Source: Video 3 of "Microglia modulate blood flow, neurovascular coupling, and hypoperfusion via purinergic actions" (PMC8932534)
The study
The authors remove or manipulate microglia in mice and measure cerebral blood flow during whisker stimulation, raised inhaled CO2 and carotid artery occlusion. They also record neuronal activity.

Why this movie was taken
It belongs to the recordings of neurons during whisker stimulation. Living Thy1-GCaMP6s mice, under ketamine-medetomidine sedation, were imaged through a cranial window over the left barrel cortex, 180-250 µm below the dura, by resonant two-photon microscopy (920 nm, acquired at about 32 Hz). Neurons express the calcium sensor GCaMP6s (green, brighter when calcium rises). Left panel: control mouse; right panel: mouse depleted of microglia by PLX5622 diet (3 weeks). The right whiskers were deflected electromechanically at 5 Hz for 15 s, twice, with a 40-s interval; a red dot marks stimulus onset. The printed clock runs from 00:00 to 01:08, read here as min:s, about 1 s per frame. No scale bar is visible in the frames supplied.

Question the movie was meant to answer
How does the calcium signal of individual barrel cortex neurons behave before, during and after whisker stimulation, with and without microglia?

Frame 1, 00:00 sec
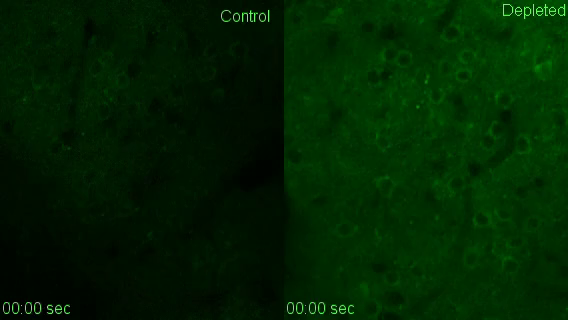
Excitatory neurons of the left barrel cortex, probably in layer 2/3 at this depth, are at rest before the whiskers move. Normally, deflecting the right whiskers sends signals through the brainstem and thalamus to layer 4, which then drives these cells. Spikes open voltage-gated calcium channels, and GCaMP6s brightens as calcium enters; its slow decay makes it report bursts better than single spikes. In other work, layer 2/3 neurons respond sparsely, so only some cells may light up.

The somata appear as thin, dim rings because the sensor fills the cytoplasm but is largely kept out of the nucleus. Between them lies a faint neuropil of dendrites and axons, with a few bright puncta that could be processes cut in cross-section. Dark curved bands are probably blood vessels, which lack the sensor, and dark round gaps may be vessels or unlabelled cells.

No stimulus dot is shown and no soma stands out as strongly active, which fits a quiet, sedated baseline. The depleted cortex is brighter overall, but expression, window clarity or laser power could explain that, so it is not evidence of higher calcium. PLX5622 removes microglia by blocking CSF1R, the receptor they need to survive; the test is whether neurons' evoked calcium changes without them.

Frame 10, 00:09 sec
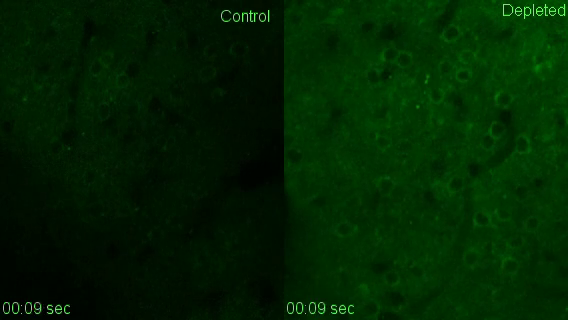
The neurons in both cortices stay at their sedated baseline through these nine seconds. No stimulus dot has appeared, and no soma gives the sharp rise and slow decay that GCaMP6s would show after a burst of spikes; the somata that later matter most for comparison, such as the one beside the curved vessel in the depleted cortex, vary by only a few percent. Isolated single spikes could still be missed: in visual cortex neurons of other GCaMP6 mice, fewer than 10% of them were detected under ordinary imaging conditions (PMC8060029).

The neuropil is also flat, within about 1% of its starting level, so the dendrites and axons around the somata show no large change in input either. The tissue itself is stable, which makes this a clean reference for the coming stimulus.

Most bright puncta hold steady, so they are probably structural or autofluorescent rather than active processes. The nuclei remain dark, as expected of healthy cells expressing the sensor. Without microglia, these neurons show no obvious spontaneous hyperactivity here, although a steady rise in firing rate would be hidden in the resting brightness.

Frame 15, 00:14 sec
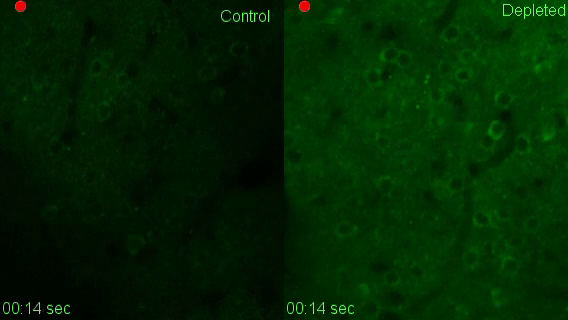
The whisker stimulus has begun, and scattered neurons in both cortices take up calcium from the first frame that carries the onset dot, 00:13. In the depleted cortex, the soma beside the curved vessel gains about 15% of its resting brightness at 00:13 and 30% by 00:14, mostly on one side of its cytoplasmic ring, while its nucleus stays dark. A patch at the field edge beyond that vessel rises with it, separate from the patch that was already bright at rest, and a soma beside a dark gap follows at 00:14. In the control, the lower of two rings near the straight vessel brightens, and two somata begin to emerge, one small and one in the dim part of the field.

Repeated 5 Hz deflections probably drive spikes in selected cells. Each displayed frame appears to average about the last eight, so even an abrupt response is drawn as a ramp, and the speed of brightening is not the speed of calcium entry.

The neuropil lifts as well, by roughly 5-10% in both cortices. Its dendrites and axons probably carry the whisker input to many cells, of which few respond strongly at the soma. Neurons can evidently respond without microglia, but this second cannot rank the two responses.

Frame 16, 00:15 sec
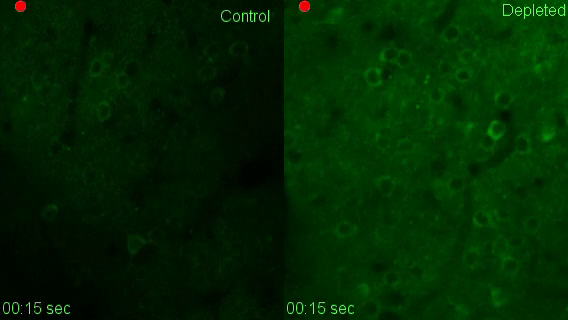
A small set of neurons keeps brightening two clock counts after stimulus onset. In the depleted cortex, the soma beside the curved vessel is now about 50% above rest, and the soma beside the dark gap has a fuller ring, about a third above rest; the patch at the field edge beyond the vessel rises by a similar fraction. In the control, the faint soma in the dim part of the field becomes a clear, tapered cell body, suggesting a pyramidal neuron.

Persistence over successive frames favours real activity over flicker. Much of the gradual climb comes from the display, which averages about eight frames; steady spiking from onset would produce the same straight ramp, so it need not mean that calcium is slowly piling up inside the cells. The one-sided ring probably reflects an off-centre nucleus or oblique optical section, rather than calcium confined to one side.

The neuropil rises too, by about 14% in the control and 9% in the depleted cortex, as expected if input reaches more dendrites than somata. Both cortices contain sparse responders, but their different baselines prevent a comparison of strength by eye.

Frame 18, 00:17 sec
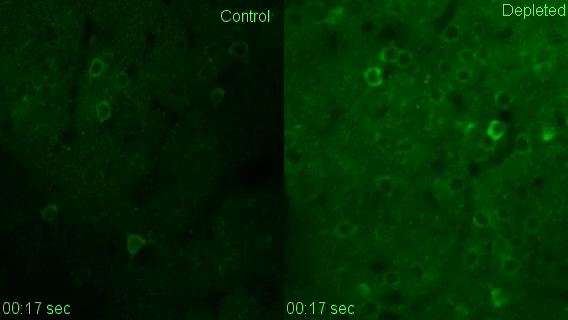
Responding neurons in both cortices keep brightening about four counts into stimulation, and the control response is now easy to see. The control's tapered soma has more than doubled its resting brightness, and both ring-shaped somata near the straight vessel gain strong outlines, the lower one first. In the depleted cortex, the vessel-side cell is more than 80% above rest, the soma beside the dark gap brightens around more of its ring, and one cell of the pair next to it rises more weakly, joined by the edge patch and another patch at the far end of the field.

A small control soma near the field edge stops gaining after 00:16. In a display that averages about eight frames, a level trace this soon after onset means that the cell has probably fallen silent again, so it may respond mainly to the first deflections.

Many neighbouring rings stay flat, and the cell touching the vessel-side neuron gains at most a fifth of its resting brightness. Selective recruitment probably explains the contrast, perhaps sharpened by local inhibition. The responders' nuclei remain darker than their cytoplasm.

The dot is gone by 00:17, but it marks onset only; the 15-s deflection should still be running, so these rises are not after-responses.

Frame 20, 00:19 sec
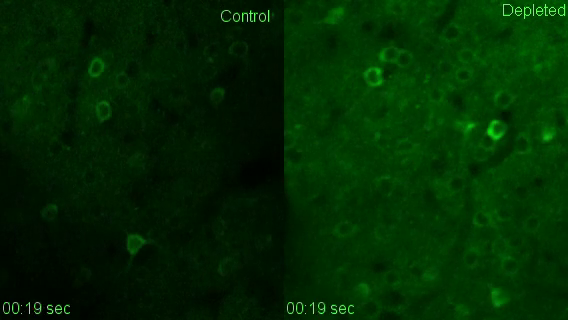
The strongest neurons in both cortices are still brightening about six counts into stimulation, while a few have already levelled off. In the depleted cortex, the vessel-side cell climbs through 00:18 and 00:19 to more than double its resting brightness, the branched structure beside it strengthens, and the soma beside the dark gap pauses at 00:18 before rising again. In the control, the upper ring near the straight vessel jumps at 00:19. The tapered soma brightens steadily and shows thin processes leaving its corners, which strengthens its identification as a pyramidal neuron; calcium entry probably makes those processes visible.

The depleted cortex's edge patch and the control's small soma near the field edge stay level over these seconds. Because the display averages about eight frames, that flatness probably means they fired mainly in the first few counts and then stopped, through spike adaptation, synaptic depression or inhibition. Sustained and brief responders therefore appear side by side, with and without microglia.

The bright puncta in the depleted cortex fade at the same time, so some tissue movement probably contributes. The neuropil is now about 20% above rest in the control and 13% in the depleted cortex, while strong somatic signals remain confined to a minority of cells.

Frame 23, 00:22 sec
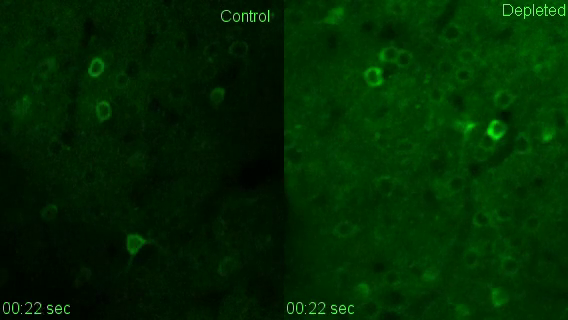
Most responding neurons reach a plateau between 00:20 and 00:22, seven to nine counts into stimulation. In the depleted cortex, the vessel-side cell and the soma beside the dark gap level off, as does the branched structure beside the vessel, which has gained about half its resting brightness since 00:15. In the control, the pyramidal soma and the lower ring hold, while the upper ring still gains. A level trace fits continuing spikes with calcium entry about matching clearance, although part of it arises because the averaged display has now filled with stimulated frames.

The brief responders are already falling: the depleted cortex's edge patch loses about a third of its gain, and the control's small soma near the field edge dims too. The neuropil peaks at 00:20 and eases slightly by 00:22 in both cortices. Total input or the number of active processes probably declines before the sustained somata do, as expected if synapses depress during a 5 Hz train.

The branched structure's gain is too large and too closely timed to the stimulus to be flicker. It is probably a dendrite or the edge of a soma taking up calcium.

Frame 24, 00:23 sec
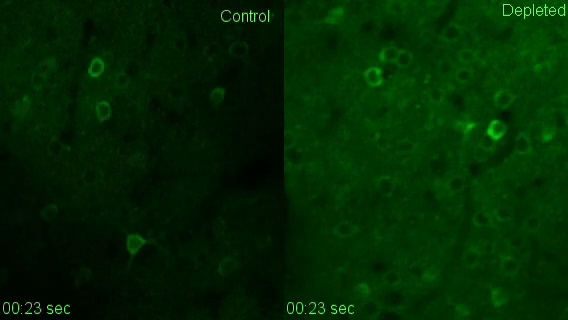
The sustained responders in both cortices begin to lose signal together, ten counts after stimulus onset. In the depleted cortex, the vessel-side cell, the soma beside the dark gap and the branched structure each give up roughly a sixth to a quarter of their gain since onset. In the control, the pyramidal soma and the lower ring near the straight vessel fall by about an eighth to a sixth. The upper ring and a small soma across the field, which both rose later, still hold.

A fall that starts at the same count in two separate mice points to a shared cause. The simplest is the end of the whisker input: if each clock count lasts about 1.5 s rather than 1 s, ten counts are the 15-s stimulus. Adaptation starting together in so many cells is possible but less likely.

Quiet rings keep their brightness, so general dimming or a focal shift does not explain the loss. Firing has probably stopped or slowed, letting pumps, exchangers and stores remove calcium. Because the display averages about eight frames, an abrupt stop should appear as a gradual slope, and this first step fits one.

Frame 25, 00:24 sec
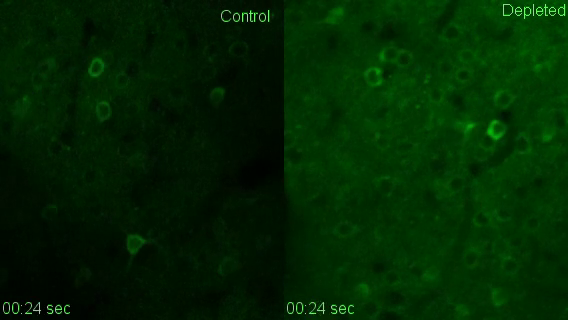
The responding neurons keep losing calcium signal at a steady pace, about eleven counts after onset, and no new cell is recruited in either cortex. In the depleted cortex, the vessel-side cell has lost a third of its peak gain and the soma beside the dark gap more than 40%, though both keep visible rings and dark nuclei. In the control, the pyramidal soma has lost about a quarter and the lower ring a third; the upper ring, which held a count longer, now falls as well.

The branched structure and the neuropil decline with them in both cortices. A dip shared by somata, processes and neuropil while quiet rings hold steady fits a common loss of drive better than a focal shift or flicker. The whisker input has probably just ended, and the nearly even steps come from the averaging in the display: each new frame swaps a quiet one for an active one.

The real calcium fall could therefore be much faster. In other work, GCaMP6s signals in cortical neurons of Thy1 mice halve in about 0.4-0.7 s (PMC4177405).

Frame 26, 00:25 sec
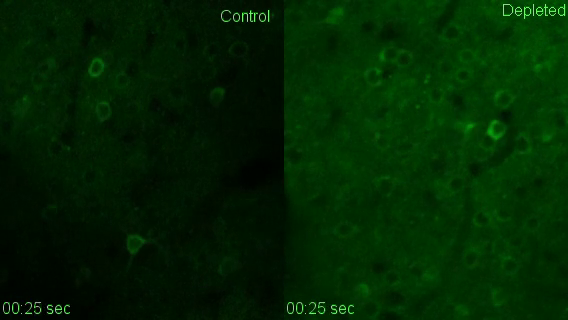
All the responding neurons continue to decline about twelve counts after onset, and the soma beside the dark gap in the depleted cortex falls furthest. It drops within one count from a clear ring to a thin one, leaving about a quarter of its peak gain, while the vessel-side cell still has half. One of the two rings beside it, a weaker responder, is fading too.

The sudden step need not mean that this cell has just stopped firing. The display averages about eight frames, and this soma had jumped eight counts earlier, at 00:17; as that burst leaves the average, the trace drops by a similar amount. The differences between cells at this moment therefore reflect when each was most active during the stimulus as much as when each fell silent.

In the control, the pyramidal soma and both rings near the straight vessel keep dimming, the lower ring fastest because most of its gain came early. Firing has probably ended in most of these cells with the whisker input, and calcium is being cleared by pumps, exchangers and stores. Neither the order of the falls nor the steep one can be attributed to microglial loss.

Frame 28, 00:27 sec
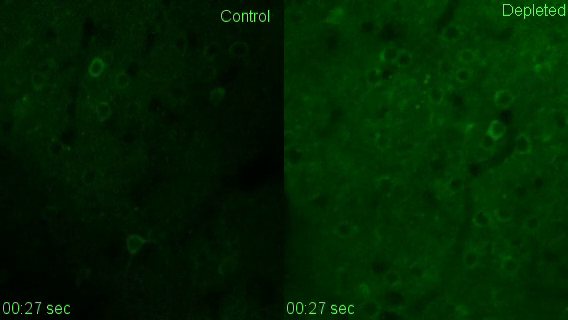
The responding neurons in both cortices are well into their shared recovery, about fourteen counts after onset. In the depleted cortex, the vessel-side cell keeps only about a quarter of its peak gain by 00:27, the soma beside the dark gap sinks to a broken outline, the branched structure is nearly lost and the edge patch, an early and brief responder, is back at rest. In the control, the pyramidal soma and its processes dim, the lower ring weakens further, and the upper ring remains the brightest cell with about half its gain.

Quiet rings near the vessel-side cell keep their outlines, so a focal shift or general dimming is an unlikely sole cause. Firing has probably stopped, letting pumps, exchangers and stores clear calcium as the sensor releases it. The slope has been steady since 00:23, which fits input that ended then and a display that averages about eight frames.

The upper ring's later fall follows from its later rise: more of its activity still lies inside the average. Both cortices recover without an obvious difference, and the neuropil returns to its resting level with them.

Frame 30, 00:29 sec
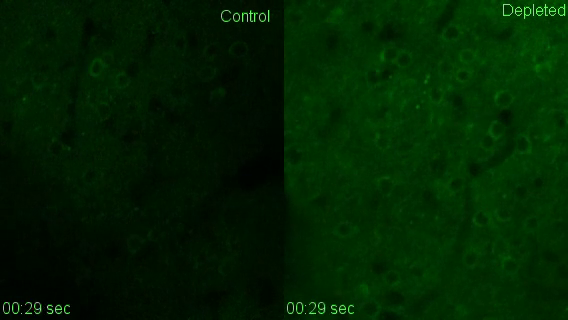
The responding neurons in both cortices return most of the way to baseline by 00:29. In the control, the pyramidal soma keeps about an eighth of its peak gain and is barely visible, its processes lost with it; the lower ring near the straight vessel nearly disappears, and the upper ring, the last strong responder, falls to a weaker outline with about a quarter of its gain. In the depleted cortex, the vessel-side cell declines over the same two counts to a thin one-sided arc, and the branched structure and the soma beside the dark gap are at rest.

Quiet rings persist in both cortices, so the losses are selective. They continue the decline that began near 00:23, when the whisker input probably ended, and the display's averaging stretches whatever the cells really did. The time course here is therefore an upper limit on how long pumps, exchangers and stores needed to restore low calcium.

Recovery occurs without microglia too, at the same clock counts as in the control. Its true rate cannot be compared, because the averaging would hide differences of a second or so.

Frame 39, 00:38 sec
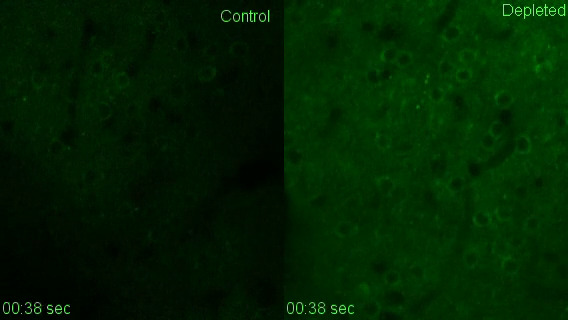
The stimulated neurons finish returning to rest by about 00:31, and both cortices then stay quiet. In the control, the upper ring near the straight vessel loses its last gain over 00:30-00:31; in the depleted cortex, the vessel-side cell stays a faint arc. The return is complete about eight counts after the fall began, just the length of the display's averaging, so calcium clearance itself was probably quicker. Neither cortex shows lasting evoked activity or a second wave.

The neuropil dips about 4-5% below its starting level near 00:30-00:32 in both cortices and then recovers part of the way in the depleted one. Reduced synaptic activity after the train, extra blood absorbing light above this plane, or tissue movement and bleaching could explain it.

At 00:37-00:38, one control soma away from the straight vessel gains a clear ring, about a fifth above its resting brightness, although no stimulus dot is shown. The rise is abrupt and confined to this cell, so it probably fired spontaneously; a nearby soma fades slightly at the time, so a focal shift is not excluded.

Neurons without microglia show no obvious failure to recover, though small rate differences would need unaveraged traces.

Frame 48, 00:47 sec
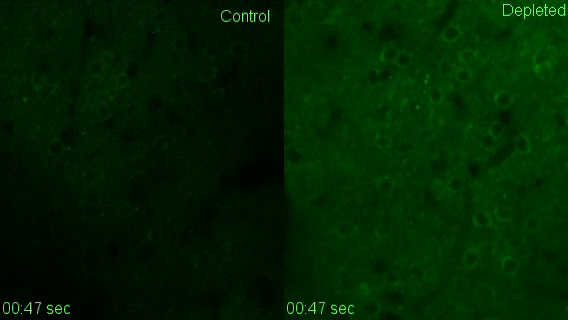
The neurons that answered the first whisker deflection stay at rest between stimuli, with no stimulus dot and no renewed response. The control's pyramidal soma stays lost in the background, and the depleted cortex's vessel-side cell stays a faint arc, so calcium clearance appears complete at this sensitivity.

The control soma that lit up at 00:37-00:38 holds the same brightness through 00:44 and then drops over 00:45-00:46. It rises abruptly, stays level and falls abruptly about eight counts later, which is how a display that averages eight frames would draw one brief event. The cell probably fired a short spontaneous burst near 00:37-00:38; slow drift of the tissue would not give two sharp edges this far apart. No comparable isolated event stands out in the depleted cortex, but one event in one cell says nothing about rates.

During this pause, synapses and ion gradients probably recover from the 5 Hz train. Neurons without microglia again show no obvious spontaneous hyperactivity. If the input ended near 00:23 and each count lasts about 1.5 s, the 40-s interval should place the next stimulus near 00:50.

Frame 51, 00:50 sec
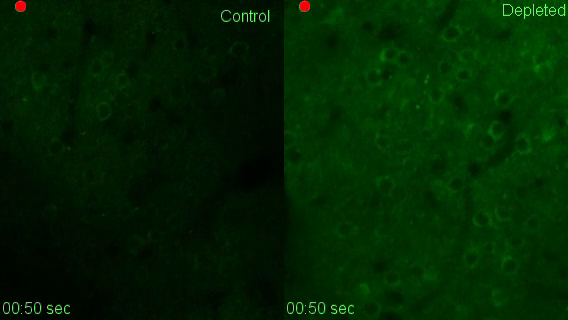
The second whisker deflection again drives calcium into a sparse set of neurons, including cells that answered the first. The onset dot appears at 00:49, after a quiet 00:48. In the depleted cortex, the vessel-side cell brightens on one side of its ring at 00:49 and further by 00:50, while its touching neighbour stays flat. The soma beside the dark gap, one ring of the pair next to it, the branched structure and the edge patch also regain signal. In the control, the lower ring near the straight vessel re-forms over the same two counts, and a faint soma emerges at the pyramidal cell's position. The neuropil lifts in both.

Repeated, stimulus-locked recruitment strengthens the case for whisker-driven firing over tissue movement, probably reflecting stable inputs to these cells. Responsiveness has recovered without microglia, but response strength cannot be ranked between the mice.

The two onsets lie 36 counts apart. A 15-s stimulus plus a 40-s pause makes each count about 1.5 s, and ten counts then span the stimulus, which matches the shared fall that began at 00:23. If the 40 s instead ran from onset to onset, the input would have ended near 00:26-00:27, after that fall had begun, so the first reading is more likely.

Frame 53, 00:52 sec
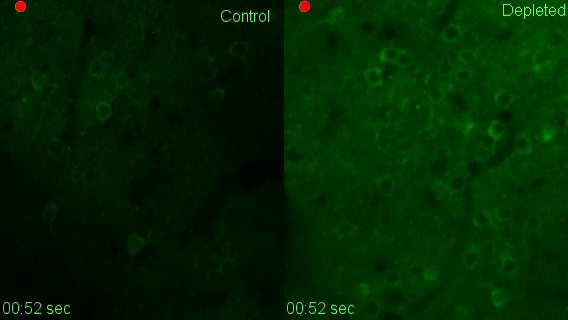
The same neurons keep gaining signal three counts into the second whisker deflection, but several climb more slowly than they did the first time. In the depleted cortex, the vessel-side cell brightens each count yet has only about half the gain it had at this point before, and the soma beside the dark gap also lags. In the control, the pyramidal soma reappears as a diffuse patch at 00:51 and becomes a tapered ring by 00:52, and the lower ring near the straight vessel strengthens nearly as before, but the upper ring has hardly started. Two small somata elsewhere emerge.

The reduction is not general: a patch near the far end of the depleted cortex gains about twice as much as in the first trial. Cell-specific adaptation left over from the first train, a change in sedation or a slightly different focal plane could all contribute.

The branched structure brightens again. Because it rises with both stimuli and rests between them, calcium entry is the likely cause. Repeated recruitment suggests that stable synaptic inputs and excitability select these cells, and this selectivity survives microglial loss in the few neurons visible here.

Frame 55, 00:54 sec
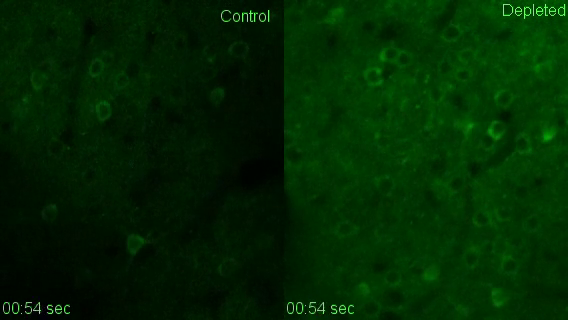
Control neurons keep brightening about five counts into the second whisker deflection, while the main responders in the depleted cortex climb more slowly. In the control, the pyramidal soma gains each count and shows its corner processes again. The upper ring near the straight vessel starts to gain at 00:53-00:54, about four counts after the lower ring, and a small soma across the field rises as well. The upper ring was also later than the lower one in the first stimulus. It may receive weaker or facilitating drive, or be held back at first by inhibition; the averaging in the display affects both rings alike, so it cannot create their delay.

In the depleted cortex, the vessel-side cell, the soma beside the dark gap and the branched structure gain only slightly, while the edge patch and a patch at the opposite end of the field strengthen. Some cells have probably slowed their firing since onset.

The neuropil has risen steadily since onset, by about 18% in the control and 9% in the depleted cortex, which fits synaptic input spread over many processes. Differing baselines still prevent attributing the difference between the mice to microglial loss.

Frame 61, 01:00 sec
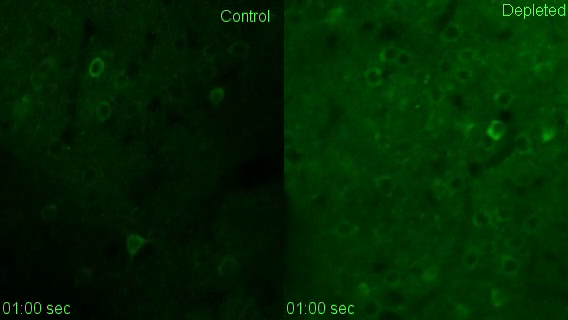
The second response reaches its peak in both cortices and then begins to fall, mostly between 00:57 and 00:59. In the depleted cortex, the vessel-side cell jumps at 00:55-00:56, probably a late burst of spikes, and then declines slowly but stays bright at 01:00. The soma beside the dark gap, the branched structure and the neuropil fall from about 00:58, and the edge patch from 00:59-01:00. In the control, the lower ring near the straight vessel weakens first, from 00:57, and is dim by 01:00. The upper ring peaks at 00:58-00:59, and the pyramidal soma falls from 00:59, keeping about 70% of its peak gain.

The shared turn comes about ten counts after onset, as it did the first time. Input that lasts 15 s, at about 1.5 s per count, would end at 00:59. The lower ring and the gap-side soma start earlier, so they probably adapted, lost synaptic drive or met more inhibition before the whiskers stopped.

Most main responders peak lower than before: the vessel-side cell and the upper ring at about two thirds of their first gain, the gap-side soma at about half, the pyramidal soma at four fifths. A few patches equal or exceed their first response, so general dimming is not the explanation.

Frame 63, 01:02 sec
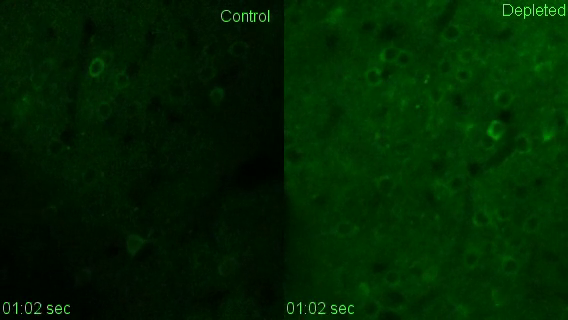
Responding neurons in both cortices continue the decline that began near 00:59, when the second whisker deflection had probably ended. In the control, the pyramidal soma and the small soma across the field dim at 01:01 and again by 01:02, to less than half their peak gain, and the lower ring sinks close to background. The upper ring has lost less than a third of its gain and remains the brightest cell, as it did late in the first response. In the depleted cortex, the vessel-side cell dims modestly but keeps a bright one-sided ring, while the patch beyond the curved vessel and another near the far edge fade more.

Several quiet rings hold, so general dimming cannot explain these losses, though a small focal shift may contribute. Firing has probably stopped or slowed, letting pumps and exchangers outpace calcium entry.

The stagger need not mean that the cells fell silent at different times. The upper ring and the vessel-side cell were most active late in the stimulus, so their bursts remain longest in a display that averages about eight frames. With or without microglia, the cells recover in step with when they were driven.

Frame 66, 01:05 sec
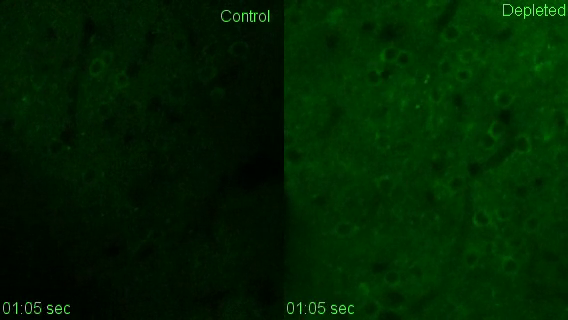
The responding neurons in both cortices clear most of their remaining signal between 01:03 and 01:05. In the depleted cortex, the vessel-side cell still has nearly half its gain at 01:03, drops sharply at 01:04 and is a thin one-sided arc by 01:05; the soma beside the dark gap loses its ring and the edge patch fades. In the control, the pyramidal soma is faint by 01:03 and lost by 01:05, while the upper ring weakens more gradually and remains as a dim outline.

Quiet rings persist beside the vessel-side cell, so the selective losses are not simply a focal shift. The cell's steep fall comes eight counts after its jump at 00:56 and is about the same size, so it is best read as that burst leaving the averaged display, not as the moment firing or whisker input stopped. The input had probably ended near 00:59, and pumps, exchangers and stores have since restored low calcium.

Recovery after both stimuli suggests that these neurons can end evoked activity and restore low calcium without microglia. Equal rates cannot be judged, because the averaging is much slower than the sensor.

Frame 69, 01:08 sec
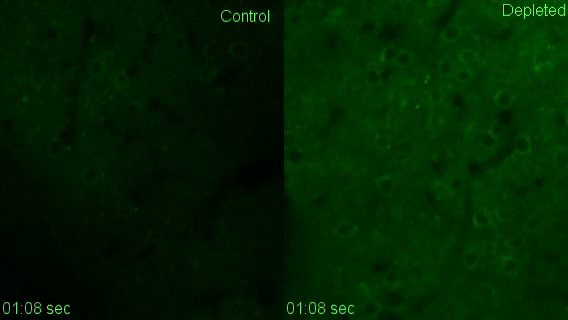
The neurons in both cortices return to rest by about 01:06-01:08, eight or nine counts after the second whisker deflection probably ended. In the control, the upper ring near the straight vessel, the last strong responder, loses its remaining signal by 01:06 and nearly matches its neighbours by 01:08; a faint soma across the field also disappears. In the depleted cortex, the vessel-side cell's arc thins mainly by 01:06 and then stays faint.

Quiet rings nearby persist, so this is selective loss rather than general dimming. The neuropil again ends slightly below its level before the stimulus, more so in the control. A tail with no rebound fits firing that has stopped, with calcium already removed by pumps, exchangers and stores while the averaged display catches up.

Across both trials, sparse neurons take up calcium, sustain or lose it individually, and recover, with or without microglia. Microglia therefore appear unnecessary for this basic response here. In other recordings from barrel cortex, PLX5622 depletion also left whisker-evoked responses unchanged, although baseline firing rose (PMC13022531). One field per condition cannot exclude differences in amplitude, timing or number of responders.

